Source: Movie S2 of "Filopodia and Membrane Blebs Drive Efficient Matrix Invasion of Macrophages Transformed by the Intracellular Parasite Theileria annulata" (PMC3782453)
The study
The authors use bovine macrophages infected and transformed by the intracellular parasite Theileria annulata (line TaH12810, established from the blood of infected Holstein calves). They embed the cells in three-dimensional matrices and use live and fixed-cell microscopy to examine cell behaviour and shape, and the molecules involved.

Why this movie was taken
It is part of the basic description of infected cells in different matrices (collagen, matrigel and a synthetic gel). Here, single TaH12810 cells are embedded in growth-factor-reduced matrigel; no drug treatment is stated. It is a single-panel, grey-scale transmitted-light time-lapse of a wide field with many cells; there is no fluorescent marker, so colour reports nothing. The printed clock runs from 0 to 1200 min. The caption gives 300 s intervals, but the file has more distinct frames than that implies, so rely on the clock. Scale bar 50 µm. The bright and dark band across the field is not explained in the paper.

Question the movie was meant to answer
Do infected cells change position within matrigel over 20 hours, and if so, how does each cell behave, and does its behaviour stay the same over time?

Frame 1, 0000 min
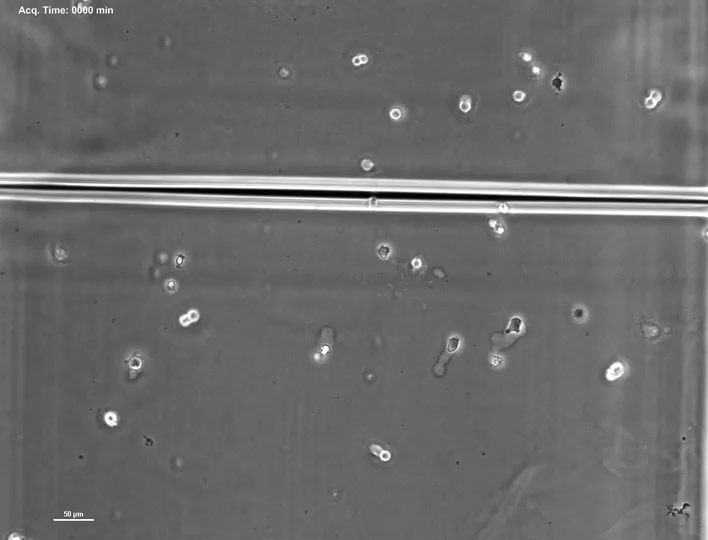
These are bovine macrophages transformed by *Theileria annulata*. From other work, the parasite lives as a multinucleate schizont free in the host cytoplasm (PMC2946958), drives host signalling that keeps the cell dividing and surviving, and makes it invasive, so infected cells spread through the animal much like tumour cells. Matrigel imitates basement membrane, a dense laminin and collagen IV mesh. To cross it, a cell must squeeze through the pores using actomyosin-driven shape change, cut a path with proteases, or push the mesh aside. The movie asks whether single cells relocate in this gel, and whether each keeps to one behaviour over 20 hours.

At the start the cells are sparse, mostly isolated or in twos, and at several depths, since some are out of focus. Most are compact and rounded, roughly 15 µm across, as expected soon after embedding. A few look already polarised: two near the centre join a compact, refractile body to a smooth, pale lobe, one reaching about 50 µm overall, and a touching pair left of centre lies at the end of a similar pale lobe. These lobes may be broad protrusions or spaces opened in the gel; a still cannot say which, nor which end leads. Touching pairs could be recent daughters or chance neighbours. Movement cannot yet be judged.

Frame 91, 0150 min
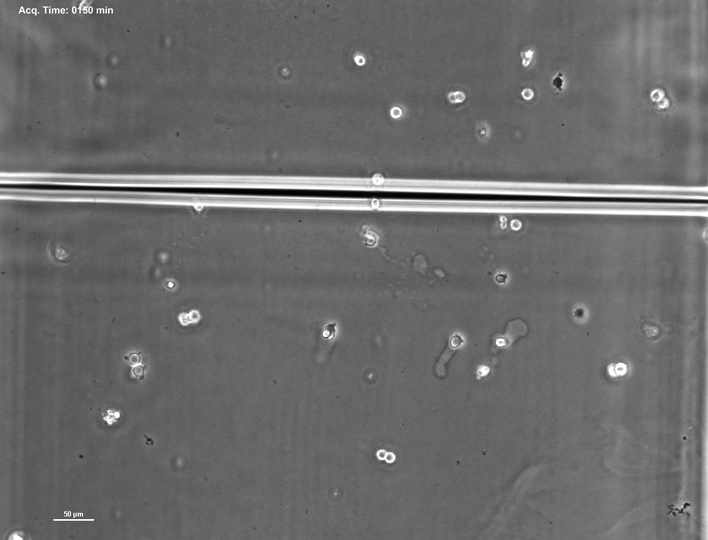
Infected cells already show different behaviours: some shuttle, some relocate, and many stay put. The cell in the narrow lobe near the centre makes three round trips in these 150 minutes, about 35 µm each way in 10-20 minutes, while the lobe's outline persists. Its neighbour also backs away, leaving the far end empty, and the touching pair left of centre runs up and down its own pale lobe about every 30 minutes. So the lobes are spaces in the matrigel, and the "polarised" 50 µm cell was a compact cell plus its cavity. Reversal within a ready-made path suggests that polarity repeatedly flips, perhaps because intact gel resists at each end. Whether proteolysis or pushing opened the space cannot be told.

Shuttling also occurs where no cavity shows: one cell at the middle of the band stands on its far side at the start, then at about 20-35, 50-60 and 90-125 min, crossing back in between. Other cells make net progress. One on the left travels about 70 µm toward and into the band, leaving a faint, beaded trail, and one below the middle of the band leaves its pocket and follows an existing beaded trail to the cell at its end by 130. Rounded cells elsewhere barely move, so being infected is not enough for migration. One at far left becomes two bodies by 70 min, probably by division.

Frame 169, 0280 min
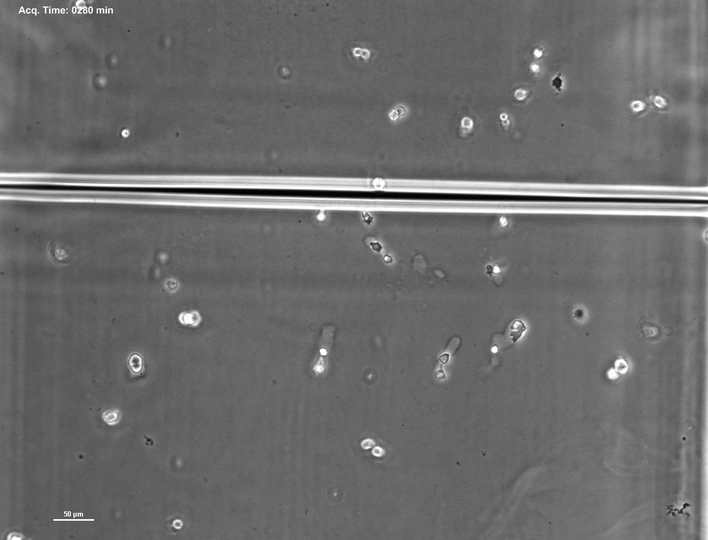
Infected cells keep migrating and dividing in the gel, and division interrupts movement. The shuttling cell in the narrow central cavity reaches its lower end by 180 min, returns to the upper end by 210, rounds up and pauses, and is two bodies by 250. By 280 both probable daughters lie in the lower half, so they inherit the mother's path. The resident of the wide cavity also rounds, from about 190, and splits near 230 just as a small cell enters from below. The cell at the end of the beaded trail near the band splits by 230, and its daughters separate along the trail's axis. Rounding probably reflects mitotic loss of adhesion and polarity. In other work, the schizont binds the host spindle and is shared between daughters (PMC2946958); that is not visible here.

The directional cell on the left crosses the band and continues beyond it, about 130 µm net in 130 minutes. The pair left of centre still shuttles together in its cavity, while the band-crossing cell now rests on the far side from about 160 to 275 min. Opened paths are therefore reused and shared. At far left, the two bodies seen since 70 min regain a single outline between 240 and 245; stacking, fusion or failed cytokinesis could explain that.

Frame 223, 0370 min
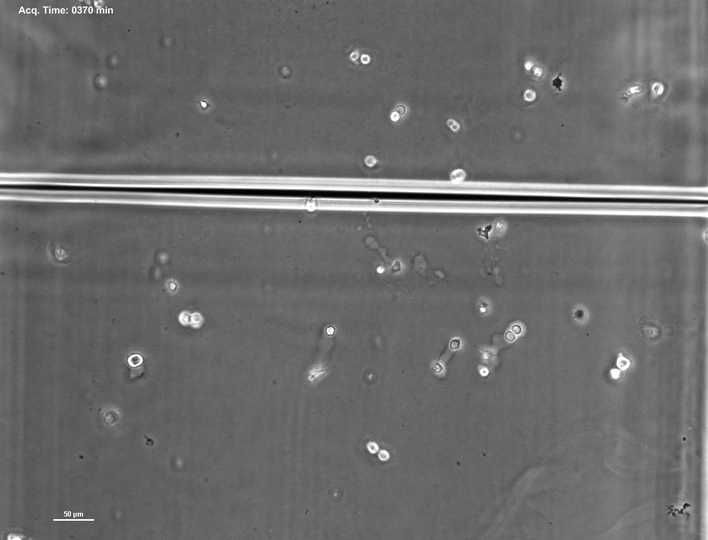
Infected cells keep the shuttling behaviour through division. In the narrow central cavity, the probable daughters sit together at the lower end, then one runs to the far end, returns by 340 min and goes out again by 370; the tunnel's shape may impose this back-and-forth. In the wide cavity, one of its three cells travels down and back, rounds up by 340 and is two bodies by 360, the second apparent division inside that space. The pair further left stops shuttling together and holds opposite ends, and by about 300 its lower cell reaches roughly 15-20 µm beyond the cavity's earlier limit, so cells lengthen a path while using it.

Other cells open new ground. The small cell above the band on the left advances about 100 µm in 90 minutes, leaving no visible cavity. Two cells right of centre part in opposite directions, leaving small vacated pockets, so beaded trails may form through stop-and-go advance. At the band, two cells enter from below at 350-360: a round one stands beyond it by 370, while a dark, elongated one is still inside. Several rounded cells do not relocate. One at far left, irregular since 120, turns pale, granular and still by 345, so it is probably dying rather than resting.

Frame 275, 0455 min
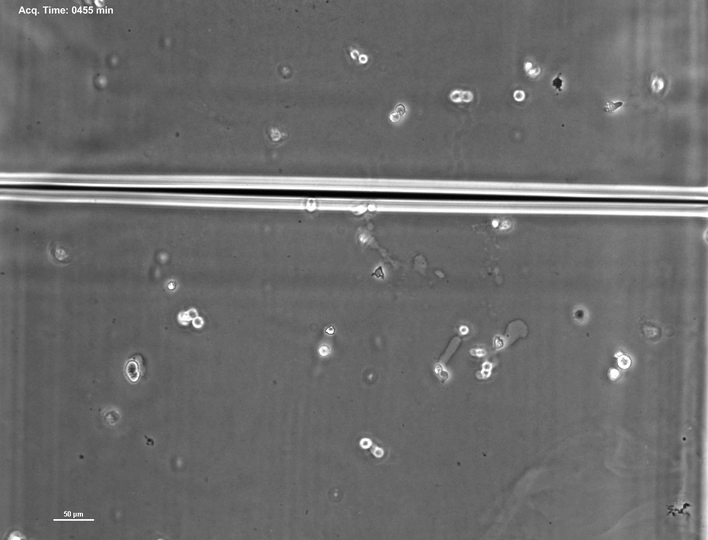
Infected cells now shuttle over long stretches as well as inside cavities. Two cells above the band meet at 385 min and part. From 410 min one moves off, and after 425 the other apparently follows along a faint track, covering over 60 µm in 15 minutes to rejoin it. The round cell that had just crossed the band reverses through it and is back on its original side by about 390. Reuse probably reflects lower resistance in opened gel, though attraction between cells could also bring pairs together. By contrast, the small cell on the left keeps exploring: it goes onward about 95 µm in 85 minutes through uncrossed gel, leaving a faint fresh track and becoming compact.

In the wide cavity the daughters resume travelling, leaving its far end empty yet open, so the gel behaves as permanently displaced or degraded. In the narrow one, both cells gather at the lower end, then one makes another return trip, while one of the two cells that parted right of centre comes to rest as a round body just outside its top. The touching pair in the left of the field becomes three bodies by 420, probably by division, while other rounded cells stay put.

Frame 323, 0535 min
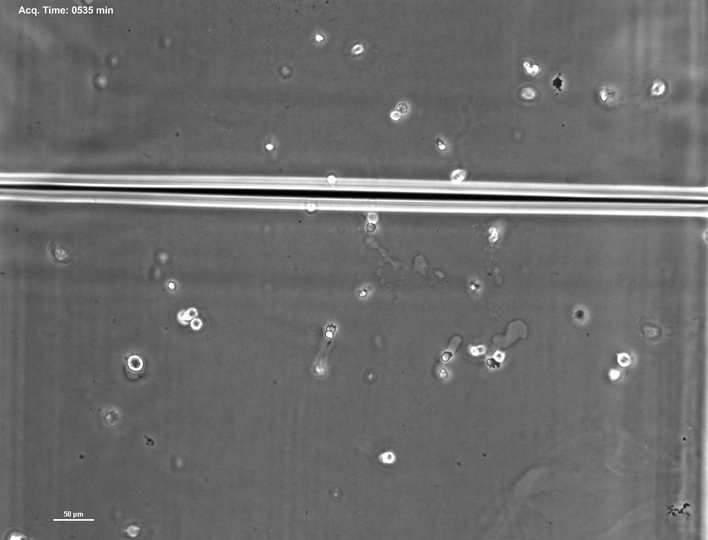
Infected cells now extend and reuse paths opened earlier. In the left-of-centre cavity, the lower cell rounds up and is probably two by about 485 min, since three bodies gather at the upper end by 505. This leaves the faint lower stretch empty; it had been vacated near 390, yet it stays open until a cell runs down it after 525 and sits about 50 µm from the others by 535. Gel is therefore displaced or degraded durably enough to guide a later run, though proteolysis and pushing remain indistinguishable. In other work, cancer cells can open lasting channels in a plastic matrix by protrusive force alone (PMC6175826). In the wide cavity, a cell goes to the far end and returns by 520.

Behaviour can also switch. The round cell that had waited outside the narrow cavity's top leaves after 500 and by 535 is about 60 µm off, back toward the pockets it came from, while the cavity's own two cells descend again. Above the band, a pair that had paused travels together for roughly 90 µm, then separates. One cell crosses the band near 465 and is back beside its trail by 505, while another crosses further left by 505 and stops at the far edge. Several rounded cells still stay put.

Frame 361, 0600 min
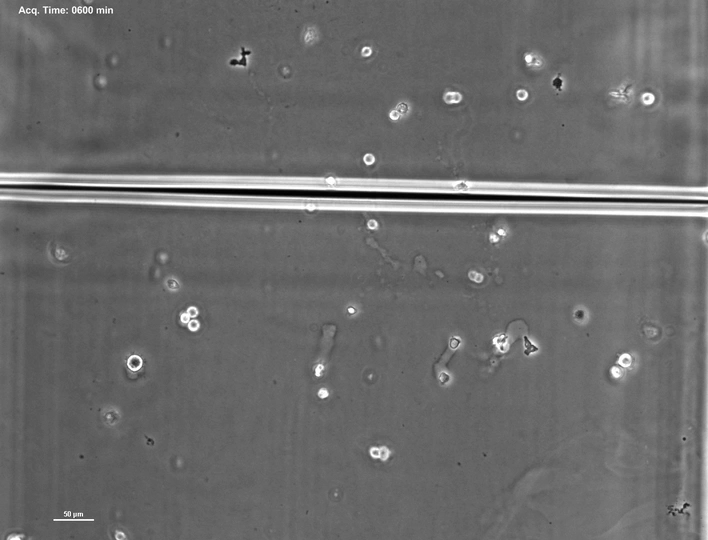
Infected cells keep alternating between travelling, rounding up and dividing. One of the two cells at the top of the beaded trail leaves its partner around 560 min, crosses the band and is about 85 µm away by 590, then stays round. It crosses where cells went over near 365 and 465, so this corridor is revisited every 100-120 minutes. Above the band, two cells pass one another: one enters the band, while the other moves away, rounds and is two bodies by 595, probably dividing. The stationary pair below the cavities merely rearranges, its two bodies overlapping and separating again.

Fast movement goes with a shape change. The cell above the band on the left turns from round to dark and jagged, then covers roughly 115 µm, probably because it flattens and extends protrusions. A similar cell now lies just outside the wide cavity, apparently having breached its wall. In the left-of-centre cavity, the leading cell pushes about 30 µm beyond the old lower end, and the others abandon the upper end by 600, so an existing path is being extended. The narrow-cavity cells still shuttle.

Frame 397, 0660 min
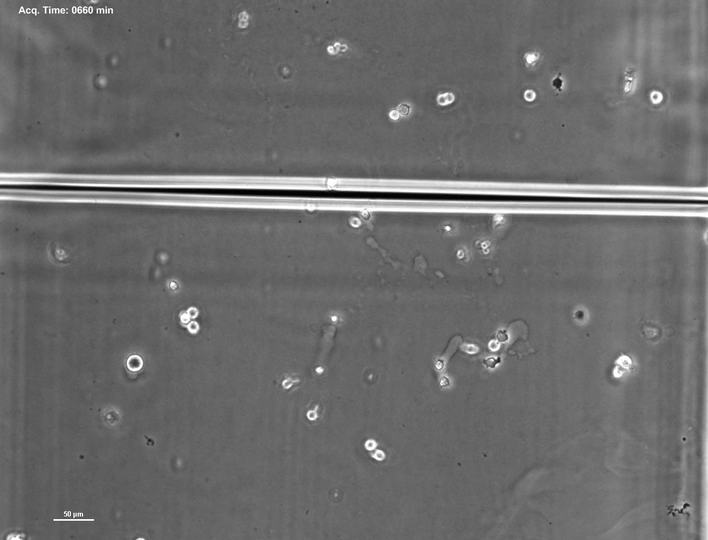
Infected cells now branch out from old paths and reunite with former partners. The cell that had crossed the band starts back after about 610 min and by 660 lies against its partner at the beaded trail, so it probably retraces its own opened path, though attraction remains possible. Another cell crosses the band in the same direction.

At the left-of-centre cavity, cells fan out from the lower end: two move about 30-40 µm in diverging directions and one stays, while a cell that has been creeping over from the beaded trail's end reaches the upper end. One path can thus give rise to several. In the narrow cavity, both cells meet at the top by 620, then descend together. A cell apparently leaving the wide-cavity cluster settles beside that top end, nearly linking the two cavities.

The earlier shape rule weakens: the jagged cell outside the wide cavity barely moves until about 640, then travels roughly 35 µm, whereas the one at upper left becomes compact while covering about 60 µm to the edge of view. That cell looks two-lobed at 660, but it was irregular and moving five minutes earlier, so a constricted migrating cell is at least as likely as a division.

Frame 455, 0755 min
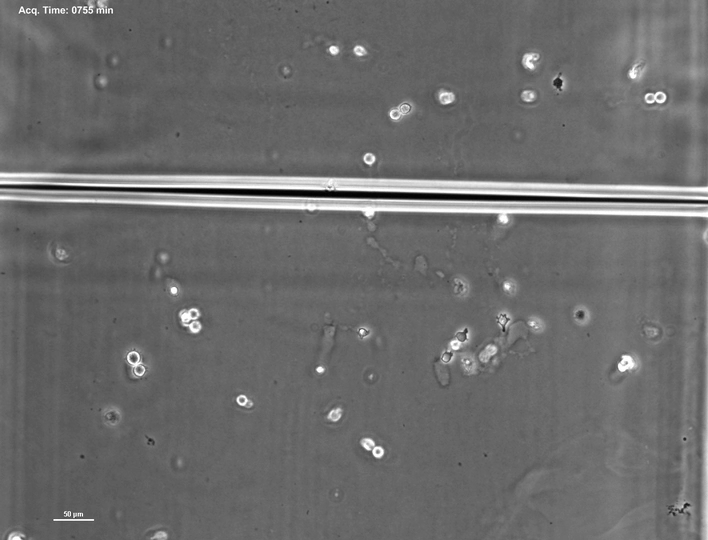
Infected cells go on opening new routes, and spreading appears to precede movement. The visitor at the top of the left-of-centre cavity is round until about 675 min, flattens into a dark, angular shape by 705, then leaves sideways and is compact again about 40 µm away, joined to the cavity by a thin track. The jagged cells just below the band and outside the wide cavity also spread, relocate, then become rounder. This partly restores the shape rule: spreading probably builds the adhesions and protrusions needed to pull, but does not guarantee immediate travel.

One of the beaded-trail partners crosses the band again by about 745. Two cells that meet below the band part; one moves toward the narrow cavity and the other passes along the wide cavity's right side. The narrow-cavity cells regroup at its top, return to the bottom by 725 and vacate it again.

Two stationary round cells each become two, at far left by 690 and at far upper right by 740, so immobile cells still enter division. The far-left one had already split near 70 min and lost the split by 245, so its divisions may not complete.

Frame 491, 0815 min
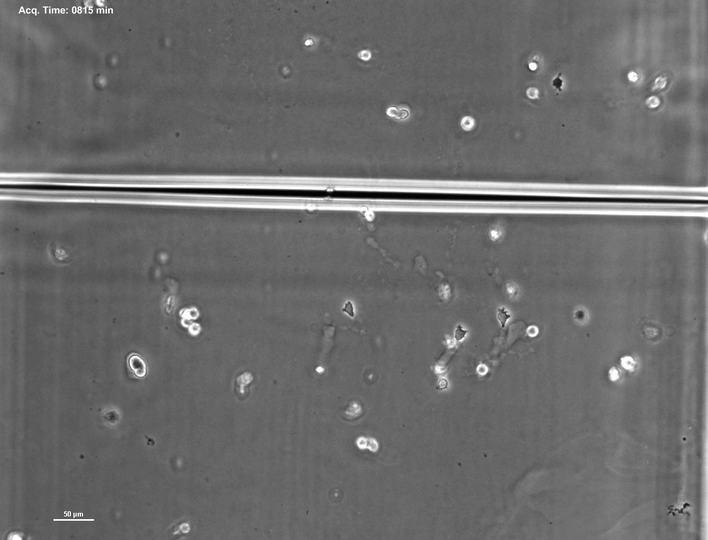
Infected cells keep reusing opened routes, and one repeats a whole excursion. The beaded-trail partner, round above the band, starts back at about 775 min, crosses and lies against its companion by 805, as after the trip that ended by 660. This strengthens route memory in the gel, though attraction could still contribute. Cells also re-enter the narrow cavity, reaching its lower end by 815, while the upper wide cavity stays empty.

The cell that left the top of the left-of-centre cavity flattens again from about 785 and by 815 is dark, angular and about 30 µm further on. Since it was compact between moves, it probably cycles between gripping the matrix and rounding.

Staying put is not permanent either. At left, a cell that had kept its place for 13 hours sets off after 795 toward the stationary cluster beside it. Another cell, paused as a round body since leaving that cavity's lower end, elongates from 795. The probable daughters at far upper right separate, one spreading about 20 µm away. By contrast, the touching pair at far left, split since 690, regains one oval outline between 790 and 795, just as its earlier split was lost by 245; fusion or failed cytokinesis now looks likelier than chance overlap.

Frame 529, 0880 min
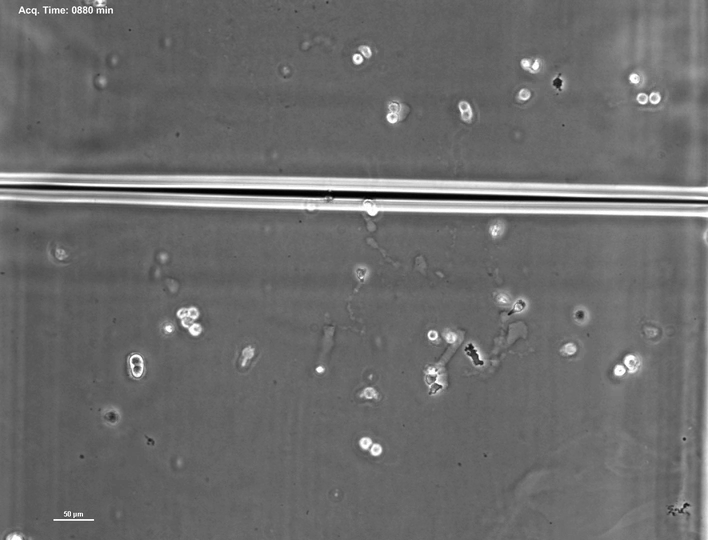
Infected cells that had been round start spreading again, so rounding is a pause, not a fixed state. The cell at the wide cavity's lower end, round to 830 min, is jagged by 860, yet gets only about 20 µm into the gel toward the narrow cavity. The visitor from below the band, round against the wide cavity's right wall at 820, flattens by 840 and travels about 50 µm outward. The jagged cell above them shifts beside a neighbour after 845 and draws into a teardrop with a thin tail. Spreading and rounding thus alternate, probably as adhesions form and release.

The cell from the left-of-centre cavity goes about 45 µm further, extending its beaded track and rounding again, which supports the grip-and-round cycle. Above the band, a cell runs about 60 µm after 845 and joins another by 875, its track showing behind it; a cell that had rounded up nearby is two by 845, probably by division. At left, the cell newly out of rest goes on round the stationary cluster.

The merged body at far left has a waist and two dark centres at 880 but one continuous outline. That fits a cell with two nuclei, though packing or a new division remains possible.

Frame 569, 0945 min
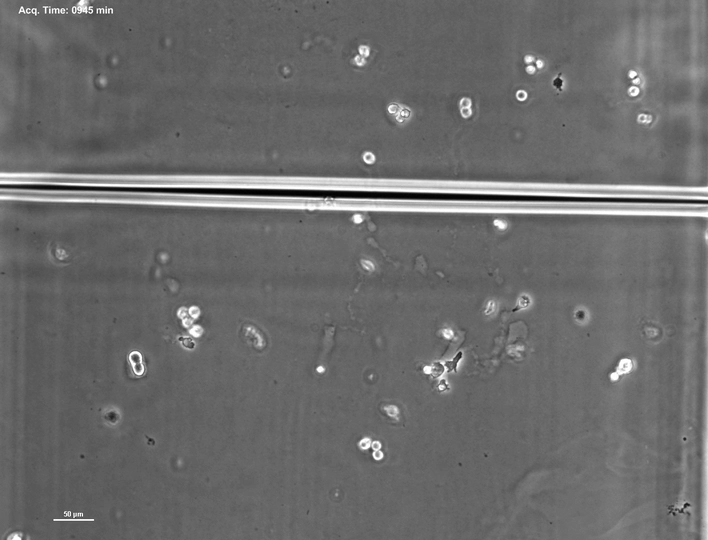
Infected cells enter and leave opened routes freely. The cell that had flattened and moved off from the wide cavity's right side reverses, elongating on the way, and by 945 min is inside the cavity's lower part, about 65 µm away. One of the beaded-trail partners parts from the other after 900 and makes another crossing, about 60 µm in 30 minutes, while looking round; its far-side visits now come about 160-180 minutes apart, against 30-45 in the first two hours.

The jagged cell between the two cavities, by contrast, gains only about 25 µm in 65 minutes before reaching the narrow cavity's lower cluster. Spreading may therefore matter most where gel must be gripped and opened, whereas cleared paths probably need little adhesion. At left, the cell already out of rest since about 800 turns dark and irregular by 910 and travels roughly 35 µm round the stationary foursome.

Proliferation continues without migration: both members of the pair below the cavities split between 900 and 915, giving four bodies, probably by division. At far upper right three cells become four by 930; a second lobe on the outermost one is gone by 950, so it was probably a shape change.

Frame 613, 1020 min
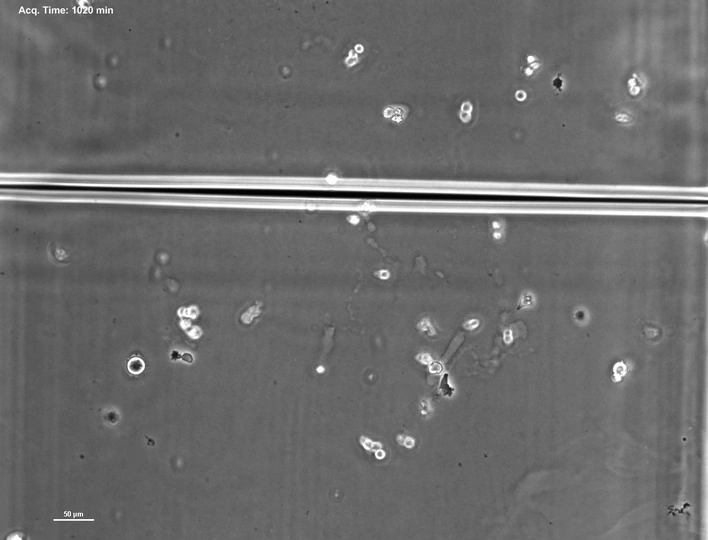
Infected cells still reuse cleared routes quickly and open new gel slowly. The beaded-trail partner, round throughout, starts back after 945 min and is through the band beside its companion by about 980, roughly 60 µm. A cell lodged in the band moves the other way, from its near to its far edge, in the same period, so no shared drift or gradient explains both.

At the narrow cavity's lower end, two jagged cells move only about 35 µm outward in 75 minutes, one becoming compact from 1005, and a pale pocket lies behind them. This fits slow gripping and opening of intact gel. Jaggedness is not essential, though: a smoother, elongated cell below them advances about 40 µm toward the stationary group through gel with no visible track, probably squeezing or pushing. Another reaches the narrow cavity's top from outside, linking routes.

At far left, the dumbbell shows one round outline from 960, about 23 µm across against some 18-20 µm when first seen and about 15 µm for nearby round cells. Enlargement favours one cell that has grown without completing division over two cells stacked end-on, but a single focal view cannot settle it.

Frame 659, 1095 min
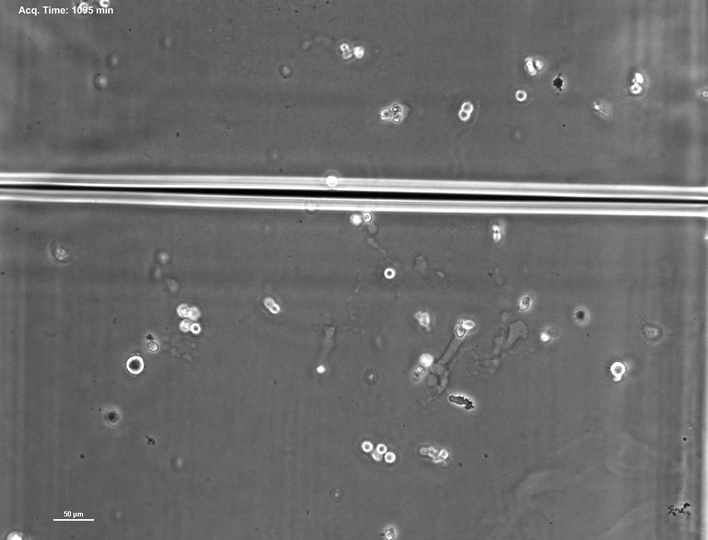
Infected cells show the pioneer-and-follower contrast in one path. The jagged cell at the narrow cavity's lower end moves only about 25-30 µm outward in 75 minutes, and the gel behind it is now a branched, cleared space. Another cell, apparently beside it at 1045 min, is back at the junction by 1060, then covers roughly 40 µm up the old tunnel by 1080. Intact gel, rather than cell capacity, probably limits speed.

Switching also continues. The wide cavity's remaining cell goes out through its right side by 1070, leaving it empty, while the dark cell beside the left foursome moves about 40 µm off and leaves a faint beaded track. Near the lower group, the smoother cell and the compact cell from the narrow cavity meet by 1070 and lie end to end. The four stationary cells beside them only rearrange, so contact between the two travellers does not recruit their neighbours; whether they attract each other or meet by chance is open.

One beaded-trail partner makes only a short trip down the old trail before rejoining its companion.

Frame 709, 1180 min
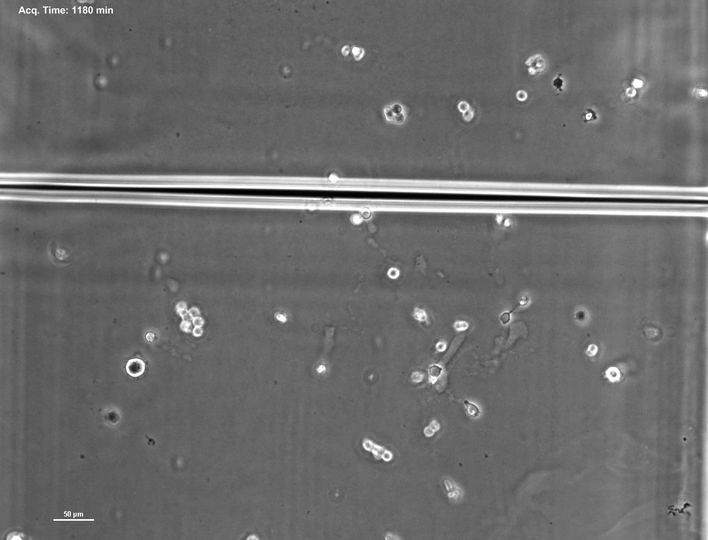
Infected cells are still dispersing, dividing and reusing paths near 20 hours. The two travellers that met beside the lower group separate by 1130 min: an elongated one moves about 45-50 µm outward, while the other goes about 30 µm the other way, switching between one and two lobes as if squeezing through a constriction. The stationary foursome beside them only rearranges.

The jagged pioneer from the narrow cavity gains merely 15 µm and smooths into a teardrop, whereas a cell in the tunnel descends roughly 50 µm by 1125. Yet the cell that left the wide cavity covers about 60 µm through untracked gel, so intact gel is not the only limit; each cell's state probably matters too. Route reuse can also stop: the beaded-trail partner that kept crossing the band stays beside its companion.

Above the wide cavity, the tailed cell rounds up by 1110 and is two bodies by 1135, probably by division; they then separate and by 1180 a thin strand joins them, perhaps a late division bridge, a trailing tail or a narrow channel. A round cell at the narrow cavity's lower end is two by 1115, and the left foursome becomes at least six bodies without a visible joiner, so cells that move and cells that stay both proliferate.

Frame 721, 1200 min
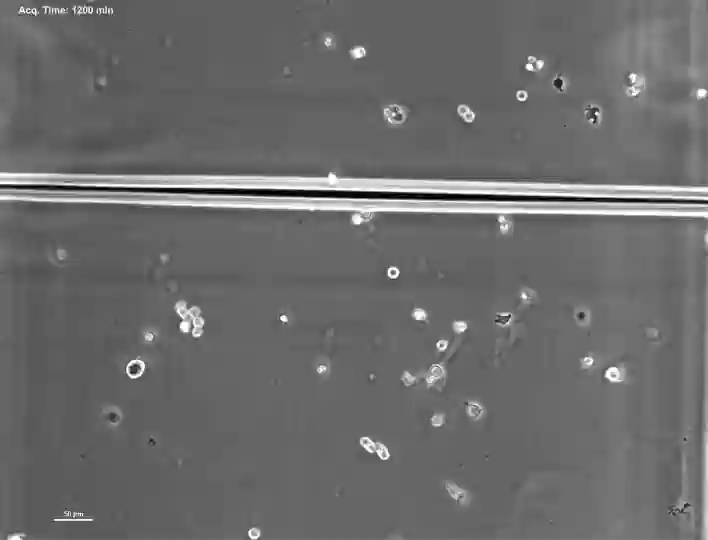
Infected cells end the 20 hours still switching between travel, rearrangement and rest. Above the band, one cell leaves its companions after 1185 min and covers about 25-35 µm by 1190 along a faint track already beside them, then slows, another quick run through opened gel. The teardrop-shaped pioneer, its tail pointing to the narrow cavity, hardly moves, while a cell at the cavity's lower end changes from jagged to round by 1195.

Above the wide cavity, the strand between the two bodies gives way to a pale, curved space around the far one and is no longer distinct by 1195. Since they appeared from one rounded cell an hour earlier, a stretched bridge or tail between separating daughters is likeliest, but a narrow channel is not excluded. The two-lobed traveller below the cavities shows one outline from 1185, so its lobes reflect a changing shape.

Overall, cells do relocate, but neither individually nor collectively in one fixed mode. The tracks' final fading is compression, not gel closure.

